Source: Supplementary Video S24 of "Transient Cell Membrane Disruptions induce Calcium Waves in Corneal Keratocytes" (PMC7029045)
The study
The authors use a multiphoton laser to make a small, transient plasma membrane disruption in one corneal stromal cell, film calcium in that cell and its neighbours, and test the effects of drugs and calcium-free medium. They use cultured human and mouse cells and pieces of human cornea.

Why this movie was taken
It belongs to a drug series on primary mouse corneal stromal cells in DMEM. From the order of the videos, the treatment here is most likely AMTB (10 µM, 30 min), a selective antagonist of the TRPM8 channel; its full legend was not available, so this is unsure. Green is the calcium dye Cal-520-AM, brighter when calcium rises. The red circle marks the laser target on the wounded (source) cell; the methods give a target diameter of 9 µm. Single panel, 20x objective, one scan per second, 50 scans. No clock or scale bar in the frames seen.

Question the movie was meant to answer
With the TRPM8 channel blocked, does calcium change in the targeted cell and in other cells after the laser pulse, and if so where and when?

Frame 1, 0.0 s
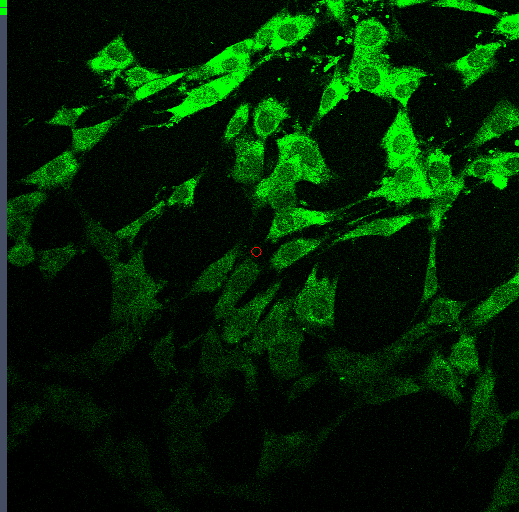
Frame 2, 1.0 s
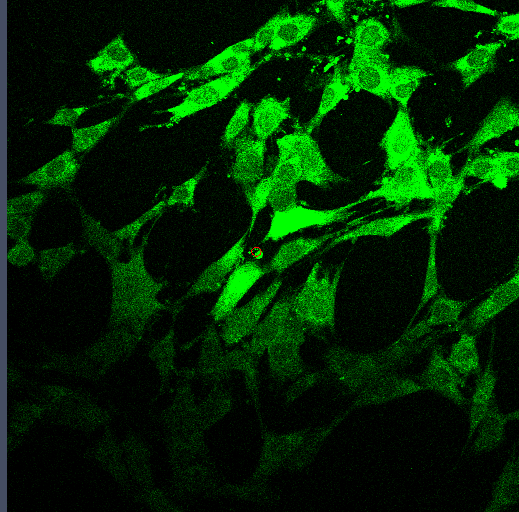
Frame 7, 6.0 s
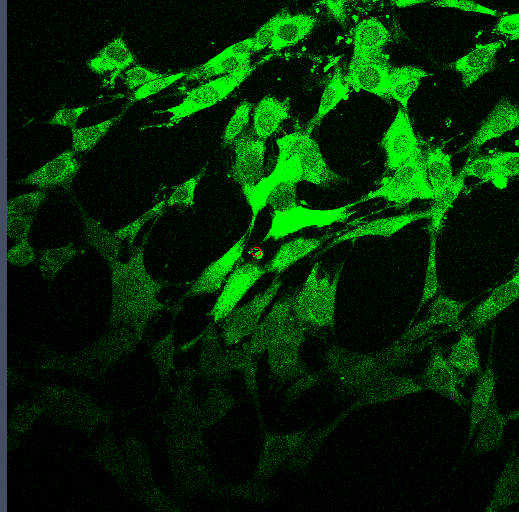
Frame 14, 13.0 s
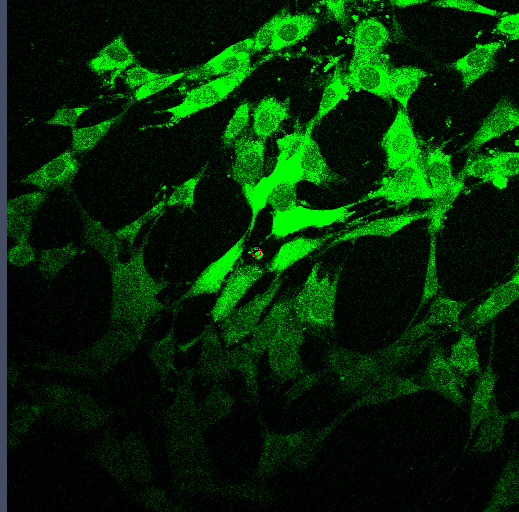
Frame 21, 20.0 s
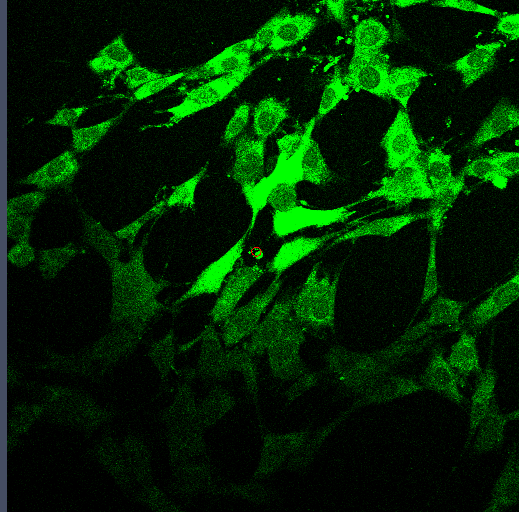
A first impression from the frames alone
Weak, distance-graded calcium rise in many separate cells within one scan, fading over about 20 s. Seen: many cells brighten together between the first two scans. By the notes' measurements the rise is about 45% at 45–70 µm, 30% at 70–125 µm and 10% at 160–200 µm. It holds until about 10–12 s and then ebbs, while the slower cell-by-cell spread continues separately. Established: diffusing ATP cannot cover 200 µm in about 1 s, and the fronts seen here move at 3–8 µm/s. Inference: a second, very fast signal such as a pressure or shear pulse opening mechanosensitive channels may precede the chemical or junctional spread. An optical offset or a longer interval around the pulse has to be excluded first.

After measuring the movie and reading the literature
Distant cells brighten by the next scan
In one film of wounded corneal cells, many but not all cells up to about 200 micrometres from the laser wound brighten slightly by the very next scan and fade over some 20 to 40 seconds; weaker signs appear in some companion films, and what carries the signal is untested.

Three things could not be tested: the true time between the first two scans, the response with a calcium-insensitive dye, and the carrier. There is also only one scan before the pulse.

What is seen in S24 is clear. When one keratocyte is torn, neighbours light up one after another, as the paper says. Beneath that there is a quicker, weaker event. By the first scan after the pulse, 22 of 35 unsaturated segments beyond 100 µm are already brighter, including 7 of 7 at 125-160 µm but only 3 of 7 at 200-250 µm. The mean step is 36% at 60-100 µm, 26% at 100-150 µm and 10% further out, against later frame-to-frame changes below 2%. It stays level for about ten seconds, then fades; most far rings return to baseline, though a few dim segments stay 14-20% up.

It does not look like an imaging fault. Nothing moved, empty background did not change, and brightness was multiplied, not added to. It is also patchy: 5 upper-left segments at 130-180 µm were silent while 17 at the same radius rose 12-79%, although I chose that sector after seeing the map.

Repetition is partial. Of three DMEM movies opened, S21 repeats it at 3-4%, and apyrase and the gap-junction blocker only at 100-150 µm. Neither K-SFM movie shows it beyond 100 µm. That would suit a need for outside calcium, but K-SFM is a different medium, its calcium-containing control (S6) was not compared, and S7 is noisy. S24's size is seen nowhere else, and one movie cannot say that AMTB caused it.

The pressure-pulse idea is neither shown nor excluded. Silent segments at equal distance count against a simple radial push, and bubble responses are published mainly close to the bubble; stronger shockwaves do act at 180-275 µm. Fast spread through coupled cells fits the patchiness, yet the network test holds for one of three masks and the blocker movie resembles plain DMEM. ATP is not excluded; against it, far cells show no later growth, and apyrase left the weak step in place.

The paper counted only cells rising by half or more, so most of this response was left out; Fig. 8 has no time courses. The nearest precedent opened is the shockwave study. New here is only a fast, patchy, mostly sub-threshold far rise in keratocytes, strong in one movie. Decisive tests: several timed pre-pulse scans, S6 against S7, a pulse into a cell-free gap, and voltage imaging.

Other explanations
1) Pressure or shear pulse (the first reader's view), about 20%. For: speed and graded fall. Against: silent segments at the same radius; crude late lost area around the target is smallest in S24 (302 µm2, against 309-1087 in five others); with single bubbles nearly all responses lay within 1-1.5 bubble radii. Shockwave responses at 180-275 µm are published, from a dedicated pulsed-laser shockwave system, and persisted in low calcium. 2) Released ATP reaching cells by diffusion or flow in an unlogged pause at the pulse, about 20%. For: interval not in the file. Against: no later growth at far cells; Fig. 1a labels its pair -1 and 0 s; near rings in S21 still climb after frame 2. S26 with apyrase (1.042, 1.033) is close to S21 without (1.043, 1.034), so apyrase did not remove the weak step; its step is also nearly flat with distance. 3) Offset in frame 1 (warm-up, focus), about 10% for S24, more for the flat 3-4% of S26. Against: background, drift, slope-not-offset, patchiness. 4) Calcium already changing by chance, about 5%: only one pre-pulse frame. 5) Unknown, about 15%.

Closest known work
Nearest, PMC7928400 (opened in passages): laser shockwave on neurons and Schwann cells, prompt calcium rise at 180-275 µm, recovered within 30 s. Same: distance and time course. Different: dedicated shockwave laser, not graded over that range, persists in low calcium. PMC8476025 (opened in passages): fly laser wounds, first-frame calcium entry through torn membranes, then gap-junction spread; confined to the cavitation-damaged zone. PMC5640625 (opened in passages): astrocytes, fast persistent junctional rise near (22.6 µm/s), slow transient ATP-driven rise far (9.3 µm/s); here the far rise is the quick one. PMC8058710 (opened in passages): bubble responses only close by, Piezo1 not needed. PMC5769656 (opened in passages): a wounded MDCK cell triggers ATP-driven calcium release in neighbours. PMC7029045 (opened): source. PMC3629559 and PMC6409003: search abstracts only. Left as new: a patchy, one-scan, mostly sub-threshold far rise in keratocytes, strong in one movie only.

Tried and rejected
Drift, background change and additive glare: not the cause. Saturation: only unsaturated pixels used; the upper-left silence stays. Network path versus straight distance: flips with the mask, undecided. A bigger wound in S24: not supported by a crude area measure. Share of blocks above 1.1: 0.74, 0.51 and 0.33 in S24 for the three rings beyond 100 µm, but noise alone gives 0.24-0.27 in S7, so this measure is not used for the far rings or for the weak movies. Time between scans 1 and 2: not recoverable. Viewing folder other15 failed. In my first version I called extracellular calcium a requirement; withdrawn, because S6 was not compared.

